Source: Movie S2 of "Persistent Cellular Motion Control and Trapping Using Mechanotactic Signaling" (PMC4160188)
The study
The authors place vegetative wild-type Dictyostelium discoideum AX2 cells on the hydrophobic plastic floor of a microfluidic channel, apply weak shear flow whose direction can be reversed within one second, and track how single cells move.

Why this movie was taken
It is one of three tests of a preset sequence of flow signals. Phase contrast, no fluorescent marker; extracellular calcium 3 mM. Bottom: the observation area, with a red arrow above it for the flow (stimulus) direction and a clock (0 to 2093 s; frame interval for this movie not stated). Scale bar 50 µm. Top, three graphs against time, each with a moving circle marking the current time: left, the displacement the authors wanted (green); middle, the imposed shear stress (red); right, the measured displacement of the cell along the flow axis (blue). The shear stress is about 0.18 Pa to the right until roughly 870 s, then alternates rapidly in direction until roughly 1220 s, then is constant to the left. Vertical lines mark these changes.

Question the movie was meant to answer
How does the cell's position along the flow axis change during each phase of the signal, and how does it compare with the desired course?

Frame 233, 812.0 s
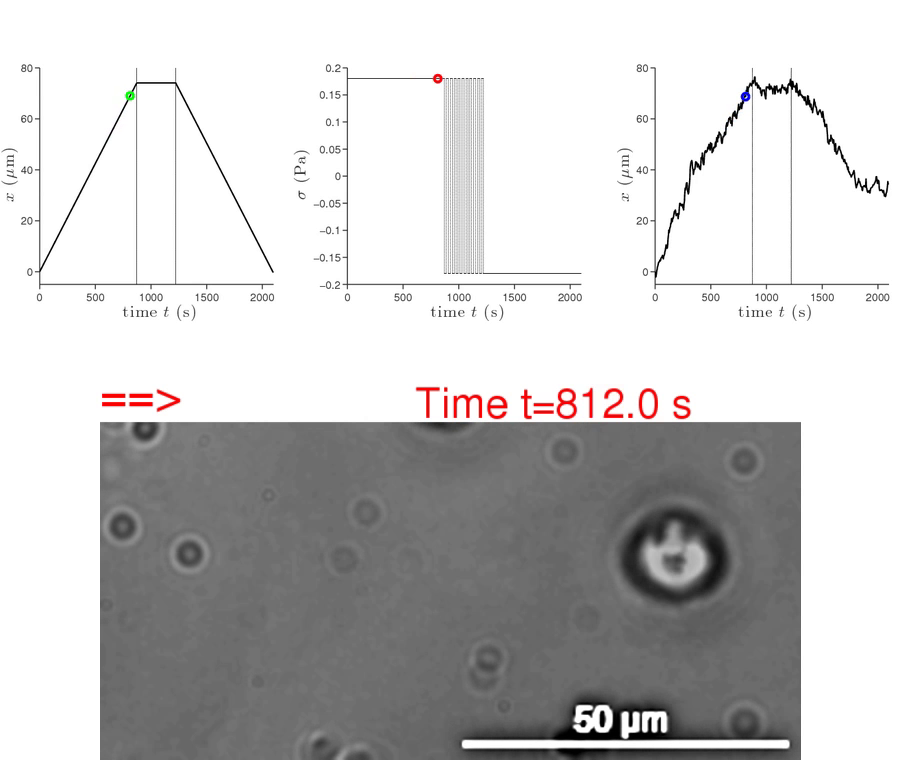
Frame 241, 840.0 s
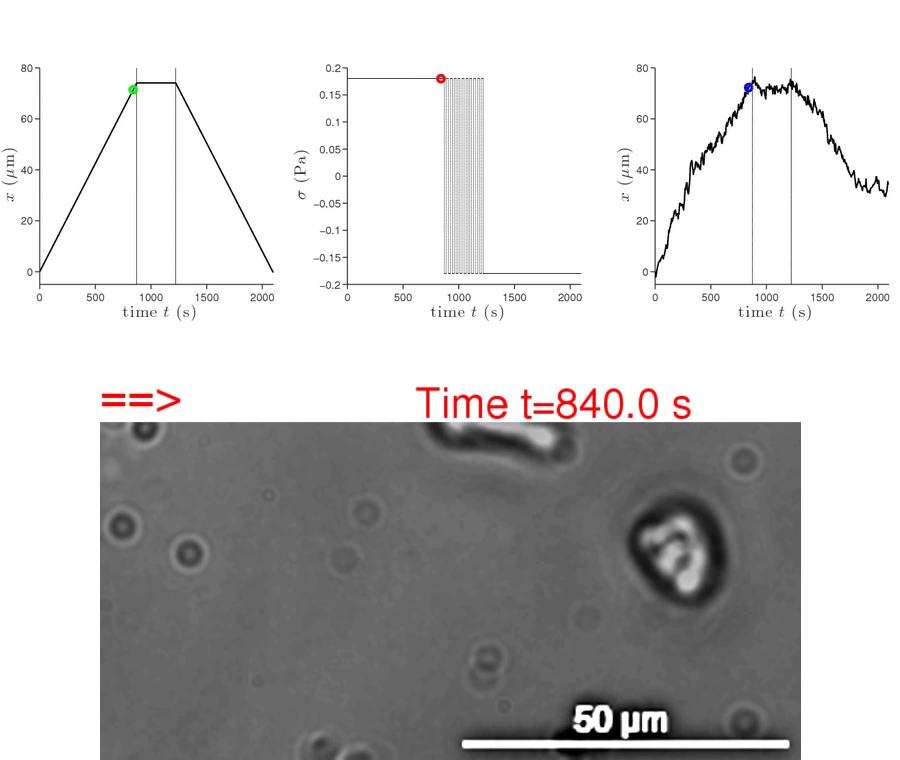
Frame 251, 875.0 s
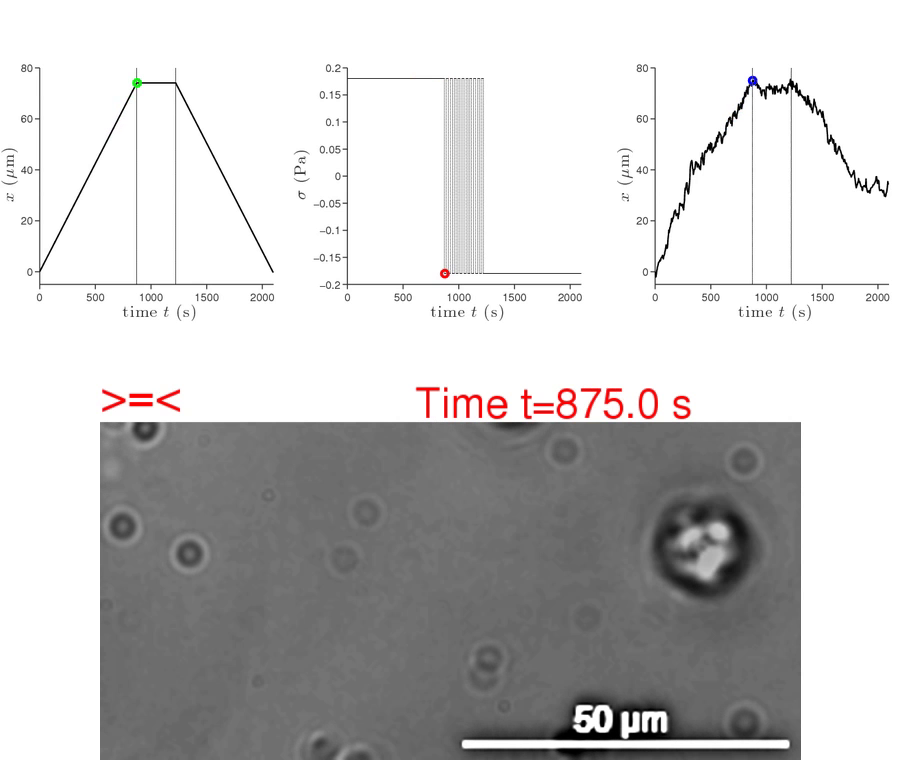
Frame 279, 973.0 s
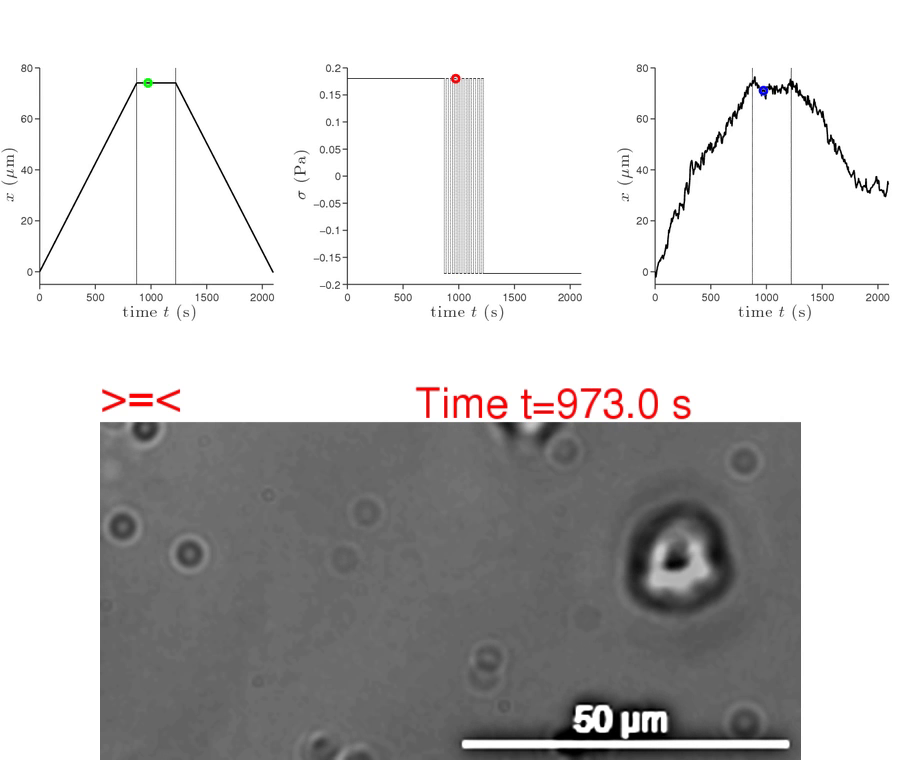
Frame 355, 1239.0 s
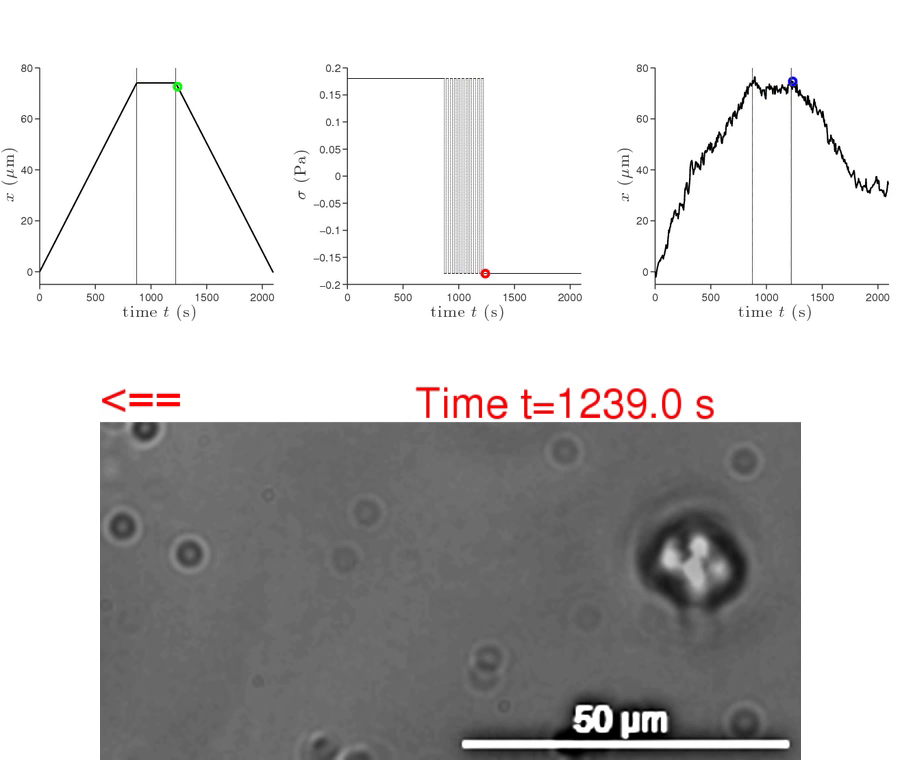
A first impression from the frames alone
Rapid reversal suppresses long pseudopods in all directions as well as cancelling net movement. Seen: during 14 s pushes few extensions exceed about 4 µm, whereas under steady flow the cell passed that length roughly every 40 s; long ones return by about 1400 s. Cross-flow shapes (1074.5, 1193.5 s) also stay short. Inference: if shear only biased direction, alternation should leave pseudopod length unchanged and leave sideways fronts untouched. The loss of long fronts suggests that each reversal resets or retracts the cortex, or that steady flow is needed to sustain extensions. Holding would then be partial arrest of front growth rather than back-and-forth crawling.

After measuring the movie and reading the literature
Amoeba's long arms shrank before flow began alternating
In one amoeba extensions are short while the flow is rapidly reversed, but most of the shortening came minutes earlier under steady flow, when the cell was still travelling; across five cells only a small further dip appears, which does not reach the sideways extensions and may or may not be due to the reversals.

The first reader saw that a Dictyostelium cell held by flow reversing every 14 s keeps only short extensions, and proposed that each reversal resets the cortex in all directions, so that holding is arrest of front growth.

The controls that would settle this (no flow, steady flow for the same time, repeated blocks) are absent from these movies. What follows rests on five cells in three movies.

The short extensions in the main cell are real: median 2.2 µm and maximum 5.2 during alternation, against 6.0 and 12.1 in the first 350 s, at every threshold tried. But the comparison used the wrong period. Under unchanged steady flow the median had already fallen to 3.8, 2.9 and then 2.65 µm before the first reversal, and stayed at 2.45 µm for 175 s after the last. Against its adjacent steady flanks the alternating phase does not differ (p = 0.39). With similarly short extensions the cell had been travelling at 0.07 µm/s, so short fronts alone do not hold it.

Extensions fell before any reversal in 4 of 5 cells, and did not recover afterwards in 4 of 5. In 4 of 5 cells some steady window is as low as or lower than alternation. Slow drift to a rounder state explains most of this; its cause is untested. A similar course from pseudopods to rounding is described under stronger steady shear (PMC11592243).

Evidence against drift alone: all 5 cells dip below the average of their flanks, pooled p < 0.001 with long flanks but 0.08 with short ones, on overlapping windows. The main cell's alternating mean is below all its steady windows. One S1 cell falls significantly against the preceding window (p = 0.005), and one S1 cell had risen before alternation. Path speed drops in all three S1 cells, though not in the main or S3 cell against adjacent flanks, and stays low afterwards. A small reversal effect is therefore not excluded.

"In all directions" fails. Sideways long-extension frames are 39, 35 and 37 before, during and after (p about 0.5). Flow-aligned ones go 66, 33, 57, lower in 4 of 5 cells (p = 0.04 or 0.08), but the contrast with sideways is not significant, and recovery is mostly one cell. In S3 long pseudopods grow during alternation and are still extended after a flow switch.

The source paper already reports trapping, the approx 20 s lag and speed falling with reversal frequency; it does not measure pseudopods. "Not real" here refers to the claimed all-direction suppression, not to the short extensions themselves.

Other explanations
1) Reversal suppresses fronts in all directions (the reader's claim; about 8%). For: 5 of 5 dip; lowest values in the main movie. Against: sideways long-extension frames unchanged (39 before, 35 during, 37 after), flank test 3 of 5 negative, p = 0.51 (full) and 0.46 (half); length shows no clear rhythm with the 28 s cycle (2.0-2.8 µm, SE 0.2-0.3); onset and recovery mistimed; S3 grows two long pseudopods during alternation that remain after a flow switch (frames 279-281 and 293-297).
2) Only flow-aligned fronts are shortened (about 30%), since 14 s per direction is shorter than the approx 20 s lag in the paper. For: axis-aligned frames >3.5 µm 66, 33, 57; 4 of 5 cells negative, pooled p = 0.04 (full), 0.08 (half). Against: axis v sideways difference not significant (p = 0.07 and 0.14; 4 of 5 and 3 of 5 negative); recovery is mostly the main cell (31 of 57 frames); axis bout counts hardly change (25, 20, 22).
3) Measurement artefact as sole cause (about 5%): four thresholds agree, cells look round by eye.
Related point, partial arrest of movement: smoothed path speed is near its adjacent half-window flanks in 2 of 5 cells (main, S3) but drops in the 3 S1 cells from 0.15-0.17 to 0.07-0.10 µm/s, staying low afterwards. This agrees in direction with the paper's Fig 7A and does not exclude partial slowing.

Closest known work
PMC4160188 (source, opened): same experiment; trapping and lower speed on reversal in 205-298 cells per period; no pseudopod lengths.
PMC11592243 (opened by passages): nearest for the shape drift. Under steady flow at nominal 0.45-2.23 Pa, DH1-10 cells first extend forward and lateral pseudopods, then stop, round up and detach. Differs: stronger shear, no reversal, ends in detachment; our cells stay attached and the main one re-extends.
PMC2729408 (opened by passages): a shallow cAMP gradient biases pseudopod direction without significantly affecting frequency or size; different cue.
PMC8415421 (opened by passages): 2 s of far stronger shear (45 dyn/cm²) gives a transient global response; no alternation.
PMC4272253 (search opening only): sensing suppressed when chemoattractant falls; different cue.
Dalous et al. 2008 and Meier et al. 2011 known only through the source paper; not returned by checks.
Left as new: at most the unproven dip in flow-aligned extensions.

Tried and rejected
First segmentation (threshold 11) included halo; replaced after viewing masks and varied. A short link distance lost S1's third cell; widened. Alignment to the 28 s cycle: no consistent effect. My earlier statement that path speed stays at flank level held for 2 of 5 cells only and is withdrawn as a general claim. S1's marker shows 4-frame steps at 6.5 s, possibly not the true period, so only window averages were used. The neighbour cell at the top edge is cut by the border and was not used. In S3 the long pseudopods reach a debris particle, so masked lengths are uncertain; they are clear by eye.

